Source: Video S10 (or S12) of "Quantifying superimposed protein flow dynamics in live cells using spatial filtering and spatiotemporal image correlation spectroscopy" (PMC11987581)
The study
The authors test whether spatially filtering fluorescence time series before spatiotemporal image correlation spectroscopy helps to measure protein movements at different spatial scales in living cells.

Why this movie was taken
Podosomes, micron-sized actin-rich structures at the adhesion surface, are one of the two biological test systems. A human dendritic cell derived from blood mononuclear cells transiently expresses LifeAct-GFP, which labels filamentous actin (shown in grey). Confocal imaging, one frame every 15 s; the printed clock reaches 24m00s. Scale bar 10 µm. The movie opens with a title card. The number of distinct frames suggests the series is shown about three times, perhaps original, Gaussian filtered (sigma 7 pixels, a blur) and heterogeneity map (each pixel compared with its local mean, 16-pixel kernel), but this is unsure. The last frame looks like a heterogeneity map; in such a map grey level is relative to the surroundings, not absolute intensity, and dim areas can look grainy. The black surround appears to be masked.

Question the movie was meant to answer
Do podosomes change in position or brightness over time, and how does each version of the images display this?

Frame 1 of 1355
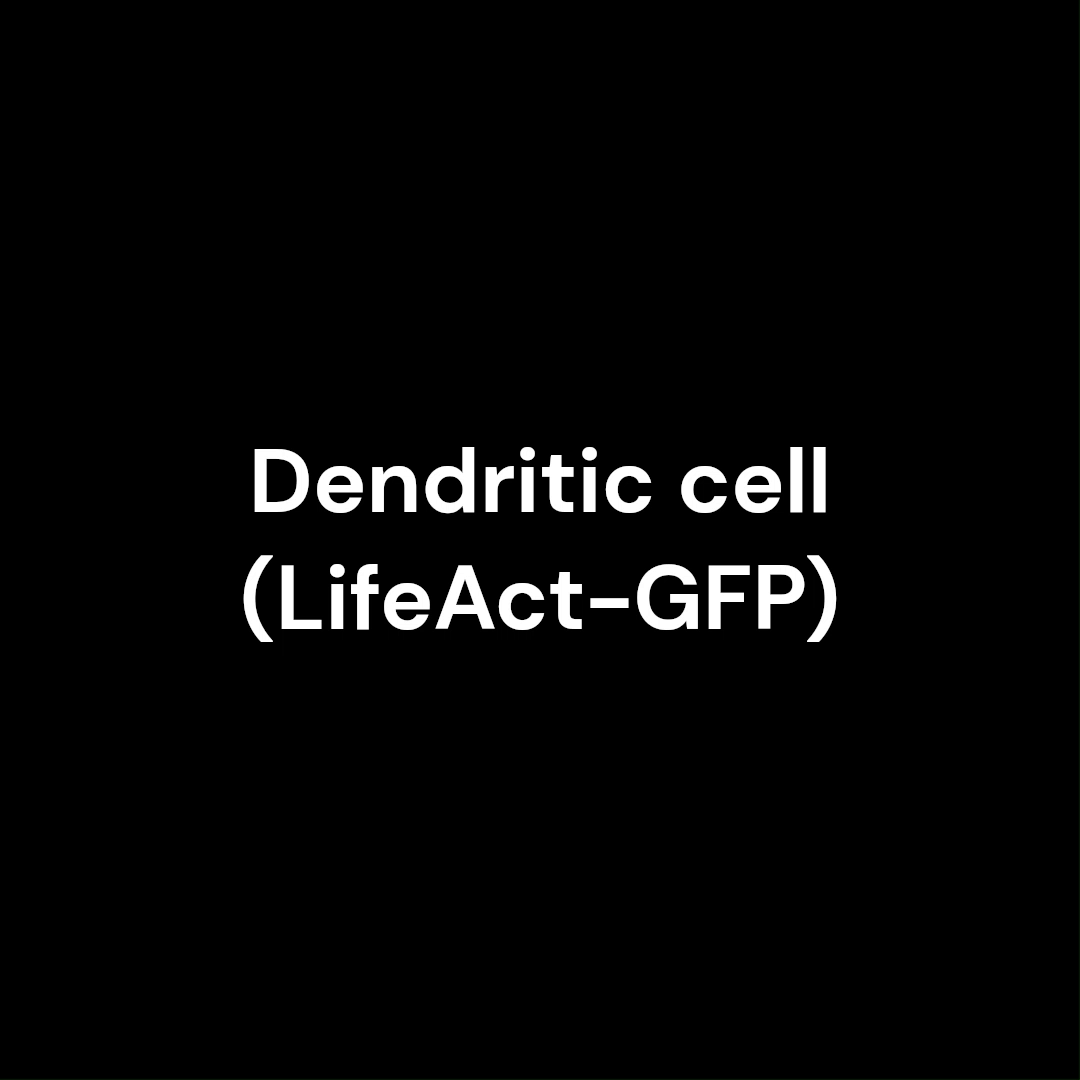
The system is a human dendritic cell, grown from blood mononuclear cells, that grips its substrate with podosomes. From other work, each podosome has a dense core of branched actin, nucleated by Arp2/3 under WASP control, within a ring of integrins and adaptors such as talin and vinculin. Actin polymerisation pushes the core against the substrate, while myosin II pulls on filaments linking core to ring and to neighbouring podosomes. Cores typically last minutes, and their actin content fluctuates as assembly and contraction trade off. Immature dendritic cells probably use this to probe stiffness, degrade matrix locally and sample antigen beneath them.

LifeAct-GFP binds filamentous actin, so a brightening spot would suggest net actin gain in a core, although a shift in focus could look similar. Sampling every 15 s for 24 minutes should follow core growth, loss and displacement, but not the faster exchange of single actin molecules. The experiment asks whether podosomes move or fluctuate in place, and whether spatial filtering separates single-core dynamics from broader, cluster-scale changes.

The cell's state is still unknown: this frame is only a title naming the cell and its reporter, so podosome number, arrangement and activity cannot yet be judged.

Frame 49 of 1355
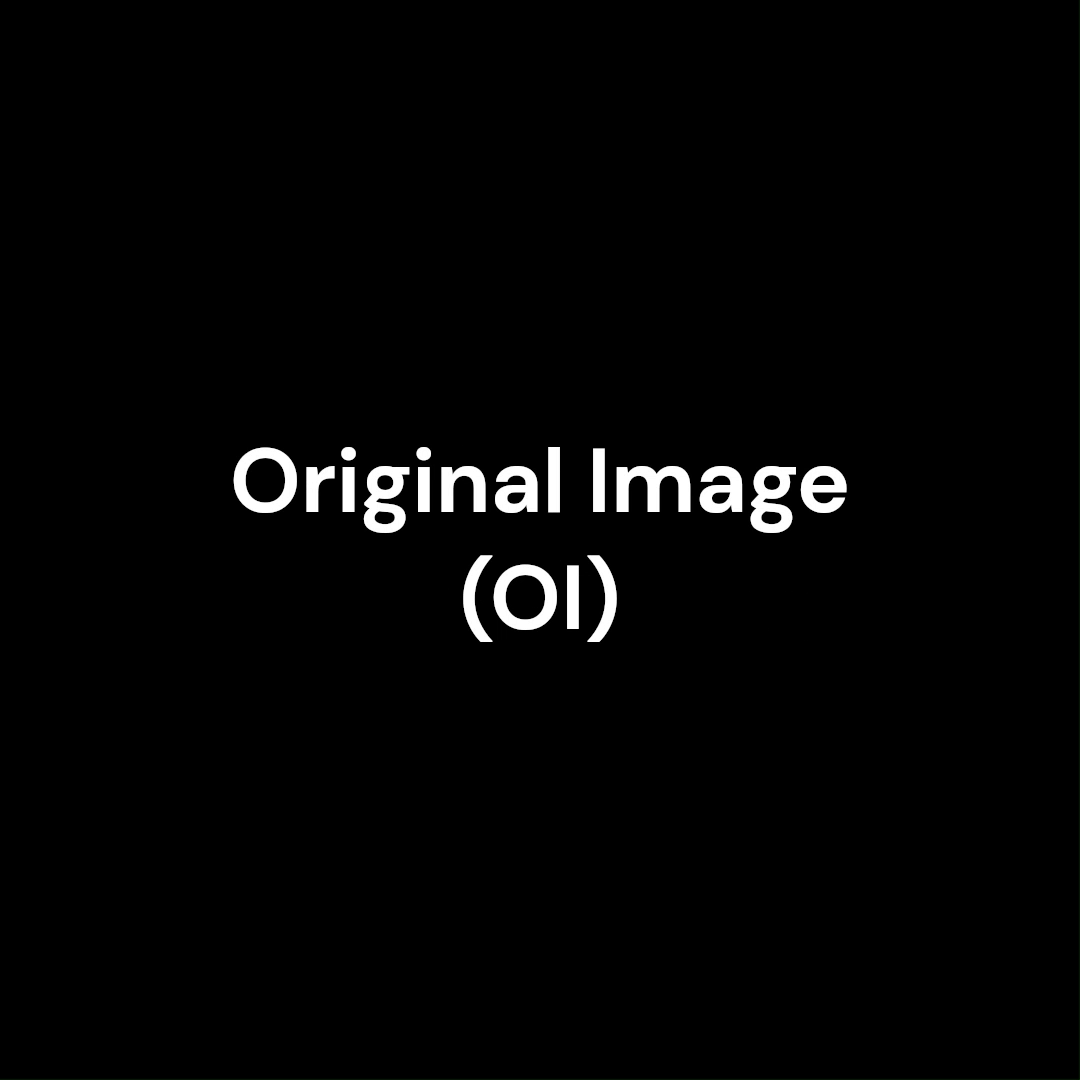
The dendritic cell has still not been shown, so nothing can yet be said about its podosomes; this second title announces that the unfiltered "Original Image" series comes first, which supports the idea that the same recording is replayed in processed versions.

For the biology, this means the coming signal should report LifeAct-GFP intensity without spatial filtering. A podosome core should stand out because its filamentous actin is dense, while the thinner cortex and the filaments linking podosomes should add a weaker background, along with unbound LifeAct-GFP in the cytoplasm. Brightness can therefore be compared between cores and followed over time as a rough measure of actin content, within the limits of focus and bleaching. Slow, cell-wide changes and single-core fluctuations will be mixed together here, and separating them is presumably the purpose of the later versions.

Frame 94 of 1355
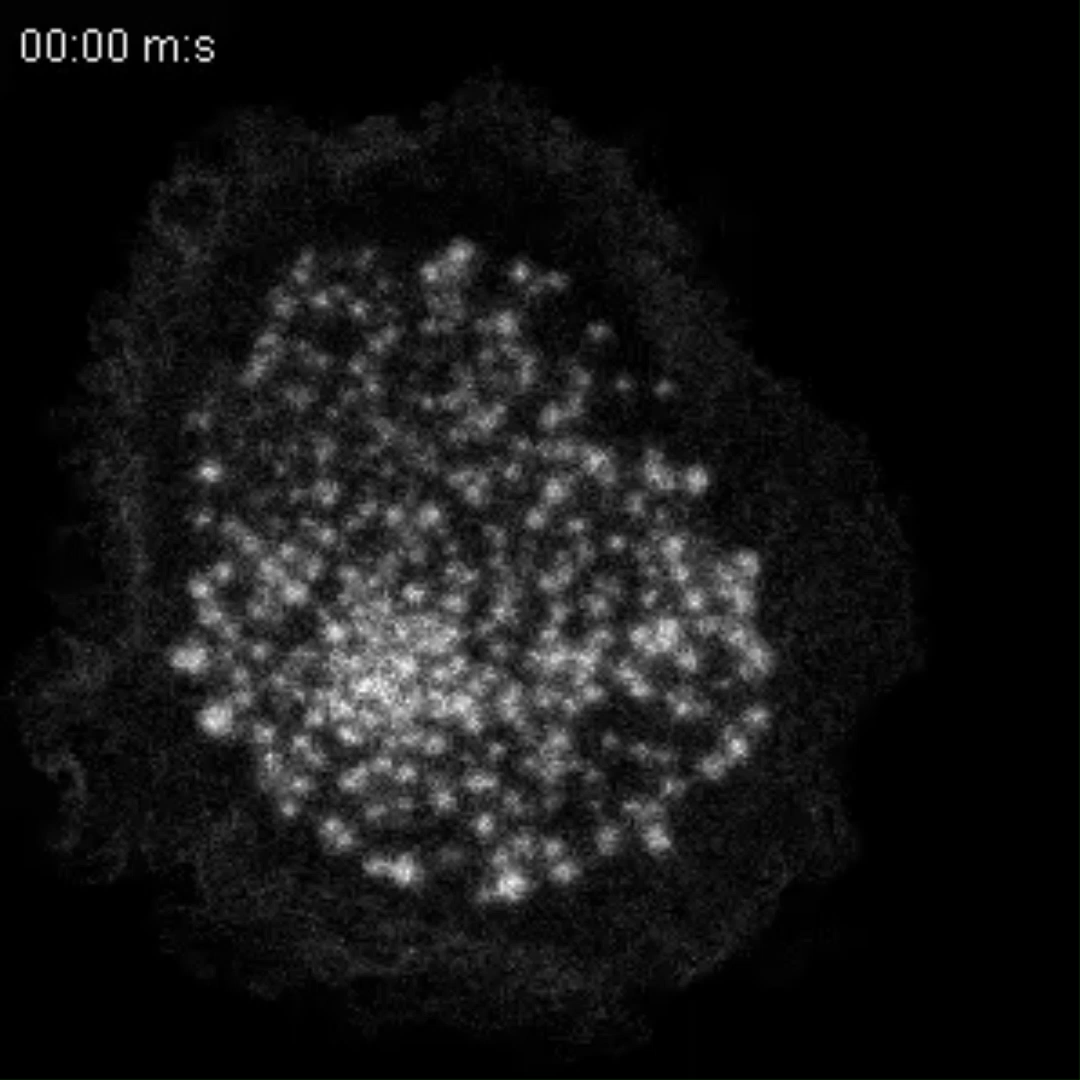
The dendritic cell has assembled a single broad cluster of podosomes across most of the central part of its adhesion surface, with a few hundred LifeAct-GFP cores packed close together. Around the cluster lies a thin, ragged-edged margin that carries far less filamentous actin and almost no cores, probably a spread lamella. An all-round skirt with no obvious front suggests that the cell is well spread rather than strongly polarised for migration.

The cores differ in actin content: several of the brightest and largest sit at the cluster's rim, while many interior ones are dimmer. They could be at different stages of assembly or contraction, or two neighbours could be merging below the resolution. Off-centre, the cores sit on a diffuse haze, perhaps from denser packing or actin and unbound reporter in thicker cytoplasm above. Small core-free gaps interrupt the array. This is time zero, so turnover and movement cannot yet be judged.

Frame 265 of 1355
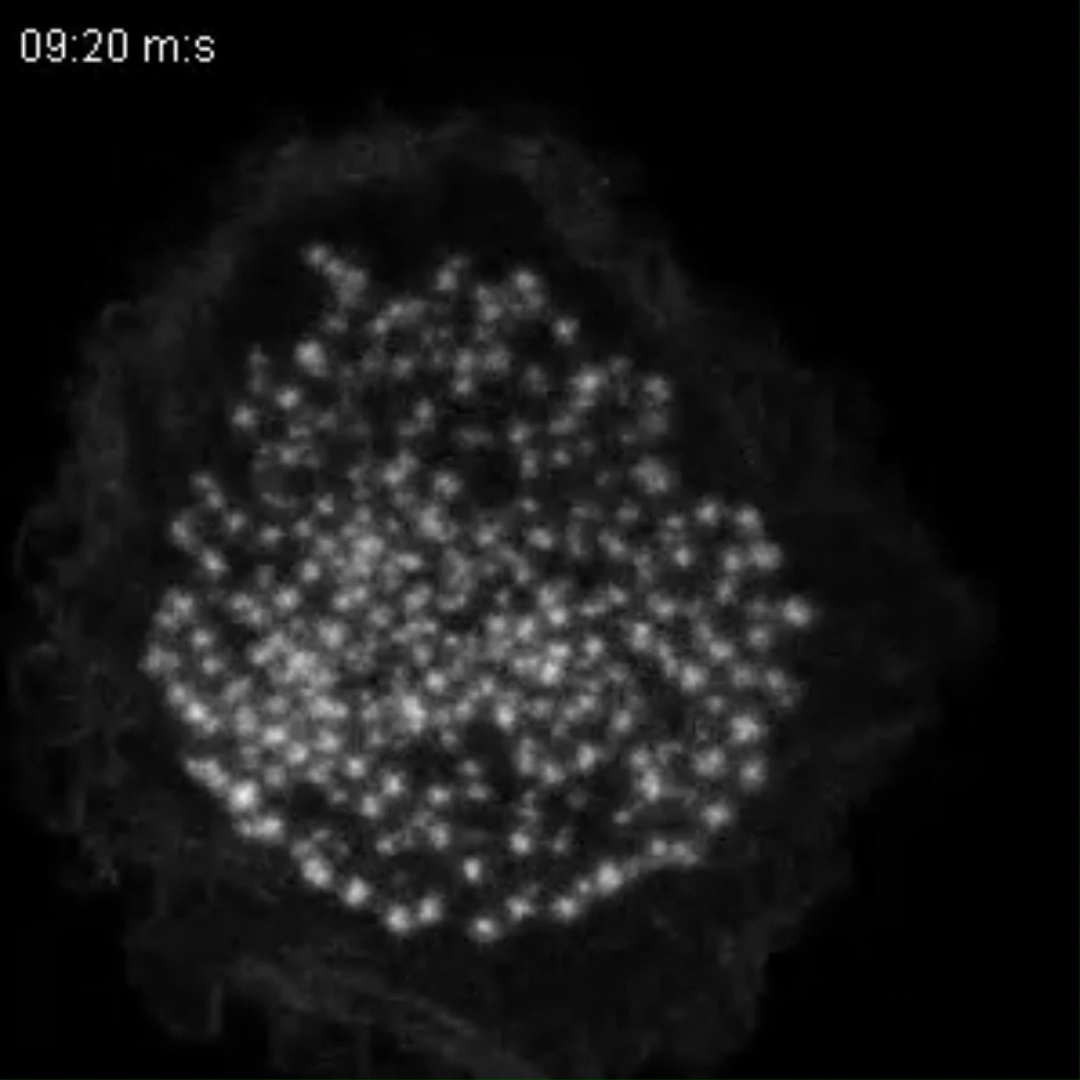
The dendritic cell keeps its podosome cluster for over nine minutes by the printed clock while renewing most of its contents. Few cores can be matched to those at time zero, and the intervening images show why: about half can still be followed after eight images and a third after sixteen, and only some 14 throughout. Those followed mostly shift by less than half a micrometre, so cores chiefly appear and fade near where they stand, while a minority persist, inside the cluster as well as at its rim.

The cluster's borders are also active. Its topmost cores go within the first minute. Both shoulders of the upper flank then thin from about 4:00, one becoming barest near 6:40, and largely refill by about 8:40, so loss there is reversible. The lower borders end about 1 to 1.5 µm farther out, and actin-rich cores line much of the lower rim like beads, with sparser ground just inside. Slow outward creep of rim cores and new assembly probably both contribute.

The off-centre haze holds steady to about 6:40, then weakens by roughly a quarter without vanishing, through looser packing, thinning cytoplasm above or a focus shift. The surrounding lamella keeps changing outline without establishing a clear front.

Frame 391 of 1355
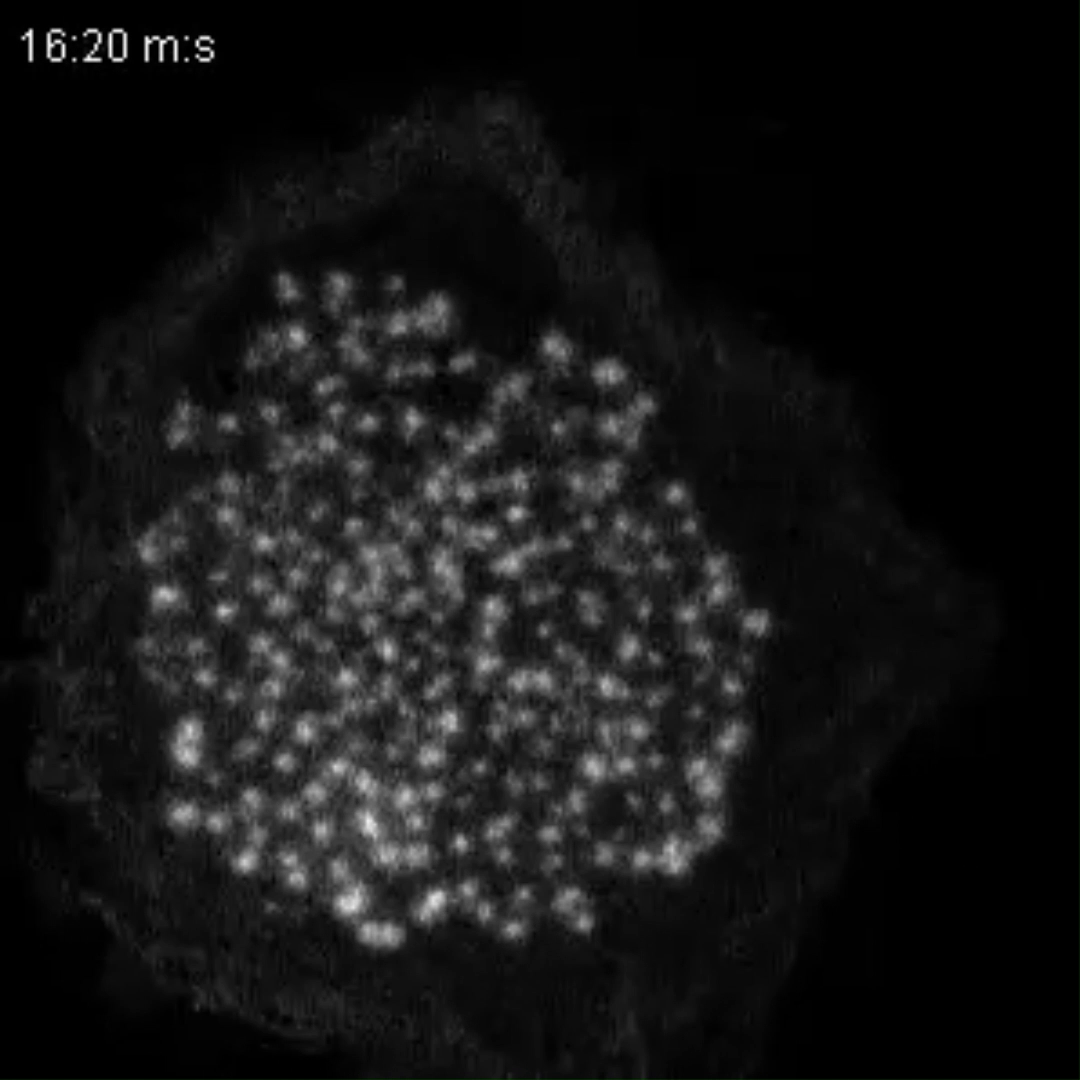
The dendritic cell holds its podosome field at a near-constant overall size while rearranging it into a rounder, more even array. The sparse ground just inside the lower rim at 9:20 is repopulated by about 11:40, and cores also fill the thin upper shoulder on one side. The other upper shoulder loses cores in a notch that is barest near 10:00 and is largely refilled by about 11:00. Just below it, cores on the lateral border dim and fade nearly in place between about 10:10 and 10:50, so that border draws in by nearly 2 µm and only partly recovers. Fading without inward travel points to disassembly, although a local lift of the membrane out of focus would look similar.

Actin-rich cores still mark the border, but they are not permanent: one bright rim patch stands out from 9:20 to 11:40 and is no longer distinctive by 12:50. By 16:20 a core-poor notch has opened in the upper flank, so the cluster is again losing podosomes there.

The off-centre haze partly returns by about 10:40 and then fluctuates at a lower level than at the start, probably reflecting changing packing, overlying cytoplasm or focus.

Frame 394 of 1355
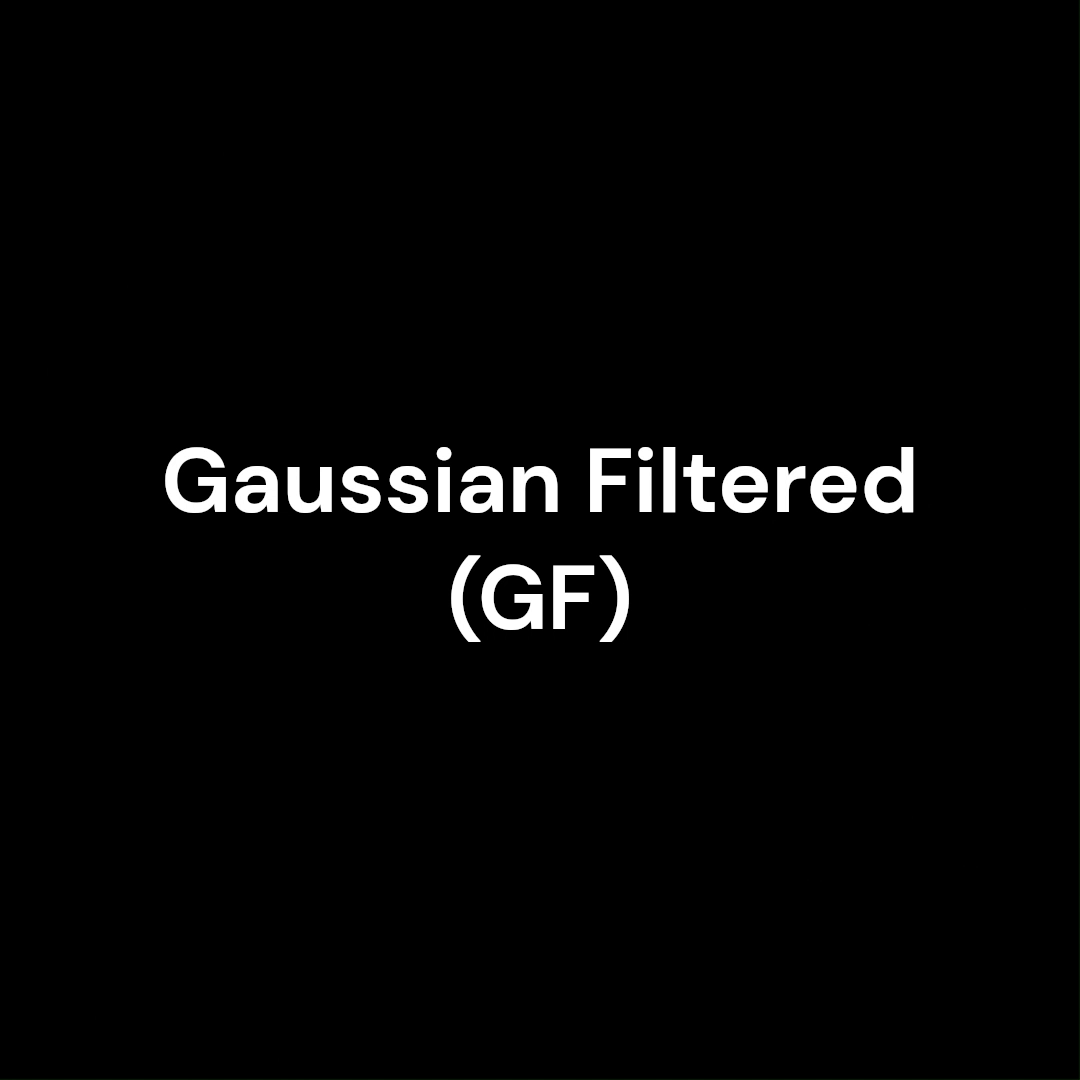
The title card shows no cell, so the dendritic cell's podosomes cannot be followed past 16:20, the last time seen in the unfiltered series. It does confirm that a Gaussian-filtered version follows. Blurring should merge neighbouring cores and their surrounding actin into a local average, so LifeAct-GFP will report how much filamentous actin each neighbourhood holds rather than the assembly of single podosomes. If the same recording is replayed, cluster-scale changes such as the upper-flank thinning and refilling and the off-centre haze should persist. Core turnover that balances locally should largely cancel out. A drifting bright region could then mean redistributed assembly and loss, without any podosome travelling.

One correction: the clock times noted so far fit 10 s steps and not all fit the 15 s sampling I stated, so turnover times from this series could be off by up to about half.

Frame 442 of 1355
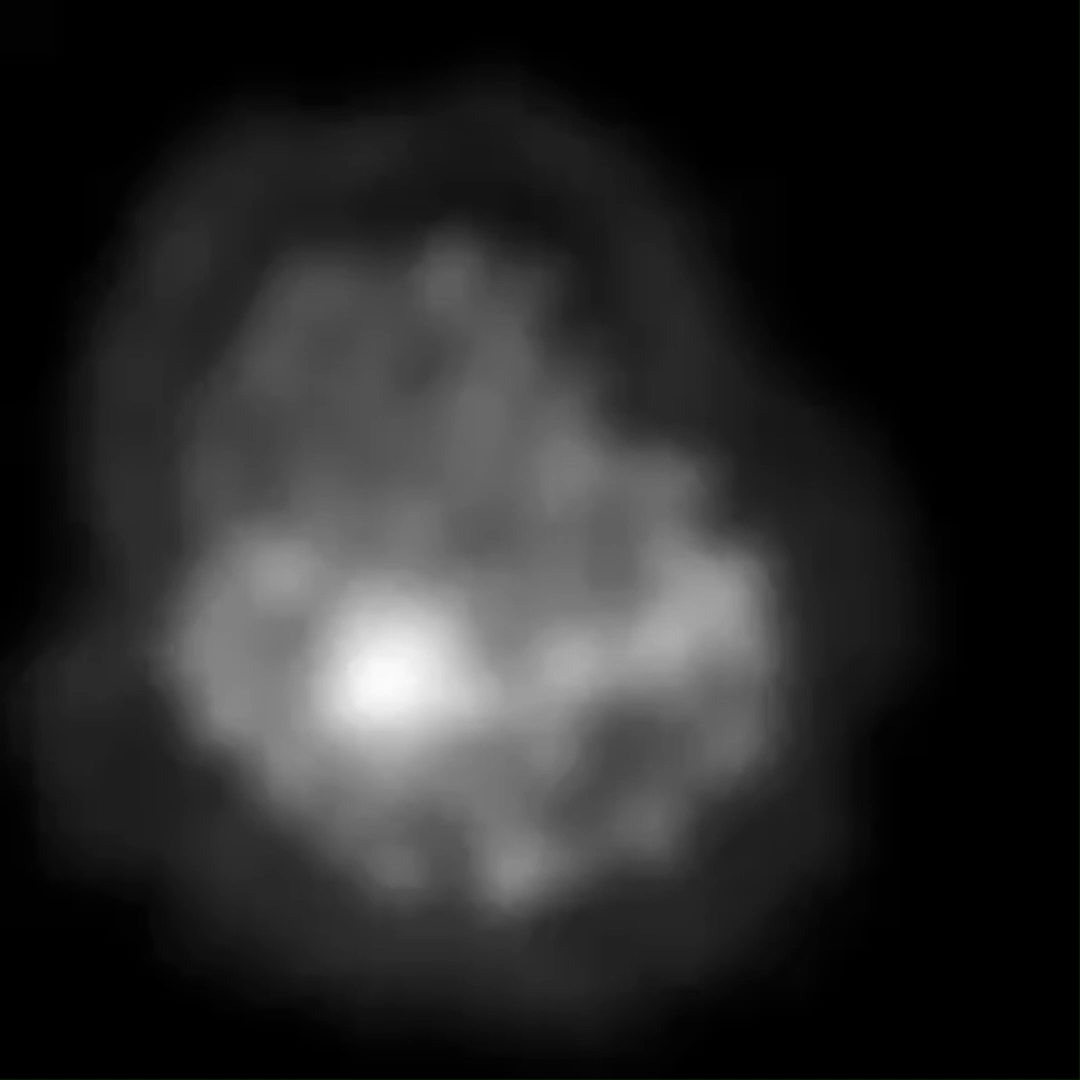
The dendritic cell's filamentous actin is unevenly shared across its podosome field once single cores are averaged away. LifeAct-GFP peaks in one off-centre zone, probably the haze seen at time zero, with a weaker lobe along one flank and a band reaching toward the peak. The cluster's upper half holds less, and a pocket inside its lower border is sparse. Bright rim cores leave only modest local maxima, so the main peak probably reflects dense packing plus signal between or above cores, such as cortical actin or unbound reporter in thicker cytoplasm, rather than one giant podosome.

The surrounding lamella also has structure: above the cluster, an actin-poor zone separates the podosomes from a slightly richer outer band, perhaps the branched or bundled actin of the cell margin.

With no clock visible and only one filtered image so far, this is probably near the start of the replay, and neither drift nor fluctuation can be judged yet.

